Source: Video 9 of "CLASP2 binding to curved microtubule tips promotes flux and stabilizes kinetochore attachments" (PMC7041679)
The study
CLASPs are microtubule plus-end-tracking proteins that also localise to kinetochores. The authors deplete CLASP1 and CLASP2 by RNAi in human U2OS cells, express RNAi-resistant CLASP2 variants, and test what each part of the protein does in mitosis.

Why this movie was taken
It is one of a series filming each variant live. This cell, treated with CLASP1 and CLASP2 RNAi, expresses mRFP-CLASP2γ ΔC-Spc25, in which the C-terminal kinetochore-binding domain is replaced by the kinetochore protein Spc25. Left panel, merge: the mRFP-tagged CLASP2 variant in red, chromosomes (H2B-GFP) in green, microtubules (20 nM SiR-tubulin) in magenta. Right panel: H2B-GFP alone, in white. The cells also carry photoactivatable GFP-α-tubulin. Spinning-disk confocal, 11 planes 1 µm apart, acquired every 2 min; the printed clock (hours:minutes) runs from 00:00 to 00:48. In the related figure time zero is nuclear envelope breakdown; the caption does not restate this. No scale bar given.

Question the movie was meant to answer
How do the chromosomes and spindle of a cell carrying this CLASP2 variant behave through mitosis, and with what timing?

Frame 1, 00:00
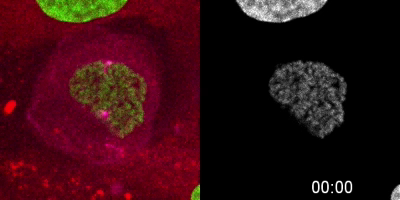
This U2OS cell is in late prophase, packaging its chromosomes inside a nucleus that still seems closed. H2B-GFP shows chromatin condensed into coarse, thread-like clumps, unlike the finer texture of the neighbouring interphase nucleus, yet confined to a smooth, nucleus-shaped territory. SiR-tubulin marks two compact foci on opposite sides of it, each beside an indentation: almost certainly the separated centrosomes, with no spindle between them yet. The rounded outline fits mitotic entry. The diffuse mRFP-tagged variant is slightly dimmer over the nucleus than in the surrounding cytoplasm, as expected if an intact envelope still keeps it out, so the clock's zero probably precedes nuclear envelope breakdown in this cell; the envelope itself is unlabelled.

Normally, microtubules from the two poles capture kinetochores, sister kinetochores attach to opposite poles, and chromosomes gather at the equator; anaphase follows once the checkpoint is satisfied. From other work, CLASPs at kinetochores promote tubulin addition at attached plus ends, sustaining poleward flux and spindle length, and help regulate attachment turnover; U2OS cells depleted of both CLASPs settle at a spindle length of about 7 µm instead of 12 µm (PMC4265759). Here endogenous CLASP1 and CLASP2 are targeted by RNAi, and Spc25, an Ndc80-complex subunit, replaces CLASP2's own kinetochore-binding domain. The movie therefore asks whether kinetochore targeting by this other route supports spindle assembly, alignment and timely segregation. No mRFP kinetochore array is resolved now.

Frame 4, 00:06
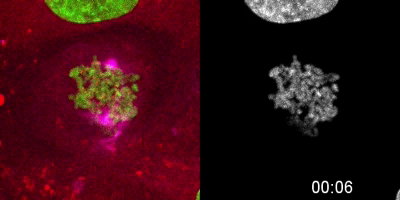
The cell has entered prometaphase: the nucleus has lost its integrity and microtubules now have access to the chromosomes. H2B-GFP threads thickened up to 00:04 while keeping a smooth nuclear boundary, and until then diffuse mRFP stayed dimmer over the nucleus than around it. By 00:06 the chromosomes have drawn into a more compact, ragged cluster with arms projecting outward, and mRFP has become brighter there than in the cytoplasm. The barrier to the cytoplasmic protein was therefore lost between 00:04 and 00:06, which dates envelope breakdown although the envelope is unlabelled.

Both centrosomes brighten in SiR-tubulin. They moved about 20% farther apart by 00:04, probably pushed or pulled along the envelope, then fell back by 00:06 as the nucleus gave way. The cytoplasmic tubulin haze fades at 00:06, suggesting that soluble tubulin and older microtubules are giving way to nucleation at the poles. A microtubule bundle trailing beyond one pole may be a remnant of the cytoplasmic array being gathered in.

Small mRFP puncta now appear among the chromosomes, consistent with the Spc25 fusion loading onto kinetochores once breakdown gave it access, although without a kinetochore marker this remains an inference. No metaphase plate has formed yet.

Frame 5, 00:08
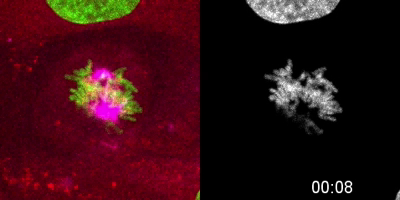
The cell has begun building a spindle through its chromosomes. SiR-tubulin at both poles has expanded from compact foci into broad, bright asters, with fainter signal now reaching between them. The microtubule bundle beyond one pole has nearly gone.

The chromosomes have reorganised around this axis, their arms splayed outward and their inner portions crowded against the microtubules. This resembles the prometaphase rosette described in other human cells, where microtubules engage kinetochores centrally while arms are pushed outward. The mRFP signal is concentrated toward that inner region, which strengthens the case for kinetochore loading, although spindle binding could contribute.

The poles have also drawn together by roughly a third. Probably early kinetochore attachments and inward forces are no longer opposed by the nucleus; inadequate CLASP-dependent flux could add to this, but tilting of the spindle in depth would look similar. Faint chromatin remains behind one pole, so at least one chromosome probably still has to congress.

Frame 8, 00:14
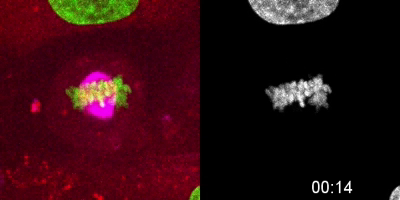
The chromosomes are congressing: kinetochore-microtubule attachments, probably helped by plus-end-directed motors and polar ejection forces on the arms, are bringing them to the spindle equator. The H2B-GFP rosette was still open and splayed at 00:10, condensed into a broad band by 00:12 and became a recognisable, ragged metaphase plate by 00:14. The faint chromatin behind one pole moved inward and is no longer distinct, suggesting those chromosomes joined the plate. One short projection still points poleward, so alignment is probably not complete.

SiR-tubulin now fills a dense bipolar spindle, yet its poles have not moved apart since 00:08, leaving it about three-quarters as long as the plate is wide, with chromosomes overhanging its sides. That shape alone is not a sign of failed CLASP function: an untreated U2OS cell and a wild-type CLASP2 cell filmed in the same study also have metaphase spindles shorter than their plates. Low CLASP-dependent flux could still limit length, as could tilt. Punctate mRFP signal overlaps the central plate, supporting kinetochore loading of the Spc25 fusion. A plate has formed roughly 8–10 minutes after probable envelope breakdown, so this cell can gather chromosomes efficiently; that does not establish that its attachments are correct.

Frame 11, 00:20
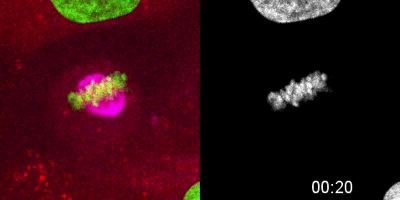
The chromosomes have finished most of their congression, and the cell now holds a compact metaphase plate. At 00:16 several chromosomes still splayed from one end of the plate, and one lay apart toward the nearer pole; by 00:18 they had been drawn in, leaving only faint chromatin beside that end. Most chromosomes therefore aligned within about 12–14 minutes of probable envelope breakdown. Late arrivals probably gained attachments to both poles, through motor-driven congression or correction of faulty attachments, though the attachments themselves are not visible.

The plate and spindle axis turned together by roughly 15°, so the spindle rotated as a coupled unit, probably through astral microtubules pulled by cortical dynein. Pole separation hardly changed, so alignment has not brought elongation. Punctate mRFP remains on the plate, consistent with the Spc25 fusion staying at kinetochores. Sisters have not separated; the checkpoint may still be active, or satisfied only recently.

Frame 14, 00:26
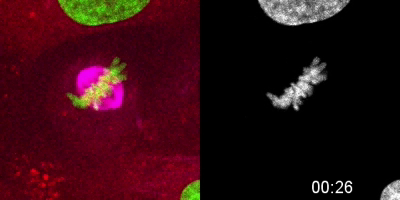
The cell remains in metaphase, holding its chromosomes at the equator with sisters still together. The faint chromatin beside one end of the plate at 00:20 is no longer distinct by 00:22, so the last outlier has probably joined. H2B-GFP shows no split along the plate, so anaphase has not begun. At roughly 20–22 minutes after probable envelope breakdown, this is not yet a clear delay for U2OS.

The plate turned by about another 20°, in two steps with a pause between 00:22 and 00:24, and the spindle axis turned the same way. Intermittent cortical pulling on astral microtubules could orient the spindle like this. The spindle stays short and broad, with little sustained pole separation, and chromosomes overhang its sides. There, arms fan outward more distinctly and one projection persists toward a pole. These arms probably lie beyond the densest microtubules and move freely while their centromeres stay held, although slight misalignment is possible. mRFP still overlaps the plate, consistent with continued kinetochore retention of the Spc25 fusion.

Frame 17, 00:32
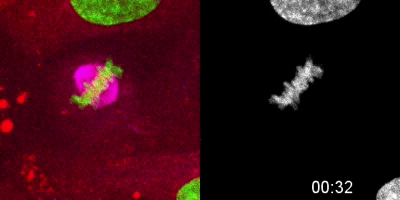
The cell is still holding metaphase: its sister chromatids remain together in one tight plate of H2B-GFP, with no split along it and no net separation of the poles. At roughly 26–28 minutes after probable envelope breakdown, it remains within a plausible U2OS range. The checkpoint may still be sensing a few immature attachments, or it may be satisfied while cyclin B and securin are being degraded; these markers cannot distinguish the two.

The arms at the plate ends change shape every 2 minutes, and the long one curling poleward at 00:26 has shortened by 00:28. That fits flexible arms on held centromeres better than misaligned chromosomes. The plate and spindle turn only slightly further, so orientation has probably nearly settled.

The SiR-tubulin spindle stays short but intact and bipolar, showing that attachment and pushing forces are near balance. mRFP still overlaps the plate. The large mRFP bodies appearing far from the spindle are probably lysosomes or aggregates, with no visible link to division.

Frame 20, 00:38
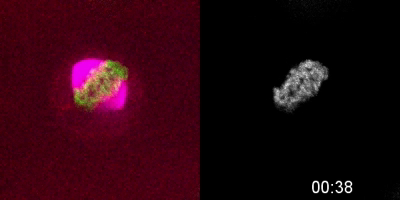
The cell has entered anaphase: its sister chromatids have lost cohesion and are being drawn toward opposite poles. H2B-GFP remained a single compact plate at 00:34 and 00:36, then widened by about 60% along the spindle axis by 00:38, opening into a mottled band. Anaphase therefore began between 00:36 and 00:38, about 30–34 minutes after probable envelope breakdown. The checkpoint has evidently been satisfied, presumably allowing APC/C to trigger securin loss and separase to cleave cohesin.

mRFP, a single stripe along the plate at 00:36, has split into two stripes on the pole-facing margins, where kinetochores should lead; a protein coating whole chromosomes would not do this, so the case for Spc25-directed kinetochore loading is now strong. Chromatin still fills the middle, probably trailing arms; lagging chromosomes cannot yet be judged. The sisters move apart broadly together, while the spindle lengthens by about a fifth, so chromosome-to-pole shortening and early elongation may both contribute.

Neighbouring nuclei vanish together at 00:34, indicating a change in imaged depth, so small spindle-size changes at that step are unreliable. The mRFP bodies outside the cell vanish with them, so they probably lay at the same depth, in neighbouring cells.

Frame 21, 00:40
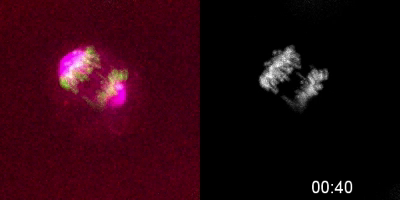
The cell is now in full anaphase: its kinetochores have pulled the sister chromatids into two separate sets, and the mottled H2B-GFP band of 00:38 has opened into a clear gap within one 2-minute interval. Both sets lie close against their SiR-tubulin-rich poles with arms trailing toward the gap, as expected when kinetochore fibres shorten and centromeres lead (anaphase A). The poles are also somewhat farther apart, so spindle elongation (anaphase B) probably contributes. Separation is brisk, so kinetochore fibres can evidently still transmit force with this variant.

Most chromatids segregate together, but thin H2B-GFP strands remain in the gap, one between the plate centres and a longer, fainter one along one side. They may be long arms not yet pulled clear, or a lagging chromatid or bridge from merotelic attachment or incomplete resolution; whether they retract should help distinguish these. The set nearer the weaker pole looks smaller and fades at one end, but tilt in depth could explain this, so unequal segregation is not established.

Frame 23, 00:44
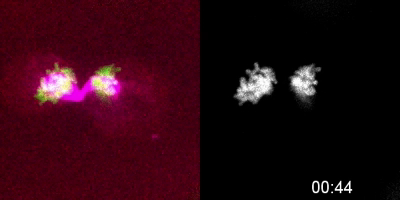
The cell has moved through late anaphase into cytokinesis: a furrow is dividing the cytoplasm, and the overlapping microtubules have been compacted into one thick bundle between the daughter chromosome sets. The diffuse mRFP of the cytoplasm outlines this directly: one body at 00:40, notched between the sets at 00:42, and two lobes joined only near the microtubule bundle by 00:44. Most visible separation came by 00:42, when the sets moved about 30% farther apart as the poles spread and SiR-tubulin appeared between them. By 00:44 the sets had turned by about 25° and separated no further in projection, while tubulin, still bright at the poles, also filled a bent, V-shaped midzone. The ingressing furrow probably gathered and bent the central spindle this way, perhaps more strongly from one side; its actomyosin is unlabelled.

The fainter side strand had largely cleared by 00:42, fitting a retracting arm. The central strand instead stretched across the gap beside a small chromatin speck, favouring a thin bridge or lagging material. Both are undetectable at 00:44; resolution or retraction is likely, but loss from the imaged depth is possible. Both sets remain condensed and knobbly, so nuclear re-formation is not yet evident. Unequal segregation remains unresolved because one end of the smaller set is still blurred.

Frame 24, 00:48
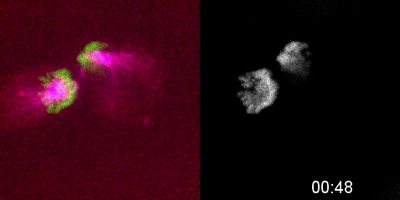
The cell has reached probable telophase: each daughter chromosome set is compacting around its own pole, and the microtubules are reorganising into two separate arrays. The knobbly arms of 00:44 have merged, over this 4-minute step, into smoother H2B-GFP cups with their open sides facing away from the sister, and SiR-tubulin fills each hollow, where the centrosome probably lies. Fainter tubulin spreads outward from both hollows, as expected if interphase-like arrays are regrowing while Cdk1 activity falls. Nuclear envelope re-formation probably accompanies this but is unlabelled.

Diffuse mRFP now shows two separate daughter outlines, so furrow ingression looks far advanced. The thick central bundle is gone, leaving only a faint tubulin patch between the sets. The wild-type CLASP2 cell of the same study keeps a bright bridge for more than 20 minutes, so here it has probably tilted out of the imaged depth rather than disassembled. The pair has turned by about 45–50° without separating further, perhaps as the daughters shift while cytokinesis proceeds; abscission cannot be judged.

No chromatin strand has reappeared, favouring resolution of the earlier material. One side of the smaller set remains blurred, so equal segregation is still unproven.

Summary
Mitosis works by coupling chromosomes to dynamic microtubules through kinetochores, holding sisters together until they are attached, then releasing them all at once. This cell started in late prophase with condensed chromatin, two separated centrosomes and a nucleus that still excluded the mRFP-tagged variant (00:00). That barrier was lost between 00:04 and 00:06. Asters then engaged the chromosomes in a rosette (00:08), which congressed into a ragged plate by 00:14; the last outliers joined by about 00:22. The short bipolar spindle held them under near-balanced forces while rotating, until cohesion was lost between 00:36 and 00:38, presumably after checkpoint satisfaction. By 00:40 kinetochore fibres had drawn the sisters apart, with some spindle elongation contributing. A furrow then notched the cell (00:42) and left two lobes joined near a bent, bundled midzone (00:44). By 00:48 the daughter chromosomes had compacted around their poles, as in telophase. mRFP puncta overlapped the chromosomes from 00:06 and split into two poleward stripes at anaphase onset, strong support for Spc25-directed kinetochore loading.

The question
The movie answers this largely for one cell. The spindle stayed bipolar, a recognisable plate formed 8–10 minutes after probable envelope breakdown (00:14), and anaphase began after 30–34 minutes (between 00:36 and 00:38), with two well-separated sets at 00:40 and probable telophase at 00:48. Single cells filmed in the same study give a rough scale: anaphase came about 14–18 minutes after breakdown in the untreated cell, 26–30 with wild-type CLASP2, and about an hour with CLASP1/2 depletion or with ΔC alone. Over the plate, ΔC shows no mRFP excess, whereas ΔC-Spc25 does. This cell therefore resembles the wild-type rescue in timing, as expected if kinetochore targeting restores function to ΔC. One cell per condition does not prove rescue, and depletion is not measured here. Spindle length and segregation accuracy are uncertain because of tilt, the depth change at 00:34 and the blurred smaller set (00:40, 00:48).

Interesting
1. The metaphase spindle stayed about three-quarters as long as its plate was wide (00:14, 00:26). Untreated and wild-type CLASP2 cells also have spindles shorter than their plates, though slightly less so, so this is at most a mild shortening and may be tilt. Depletion of both CLASPs shortens U2OS spindles strongly (PMC4265759). Moderately sure of the projected shape, unsure of the cause. Test: measure three-dimensional pole distance, and flux using the photoactivatable tubulin, against wild-type and depleted cells.

2. Plate and poles rotated together by about 35° between 00:14 and 00:26, then nearly settled. Astral microtubules pulled by cortical dynein could align division with cell shape or adhesion. Confident of the rotation, unsure of the mechanism. Test: inhibit dynein or LGN, or use micropatterned adhesion.

3. Chromatin strands crossed the gap at 00:40; one stretched further at 00:42 and was undetectable by 00:44. This could be a trailing arm, a merotelic chromatid or an unresolved bridge, possibly reflecting incomplete attachment correction. Sure of the strands, unsure of their identity or fate. Test: image centromeres and PICH at higher time resolution, and score many cells for lagging chromosomes and micronuclei.

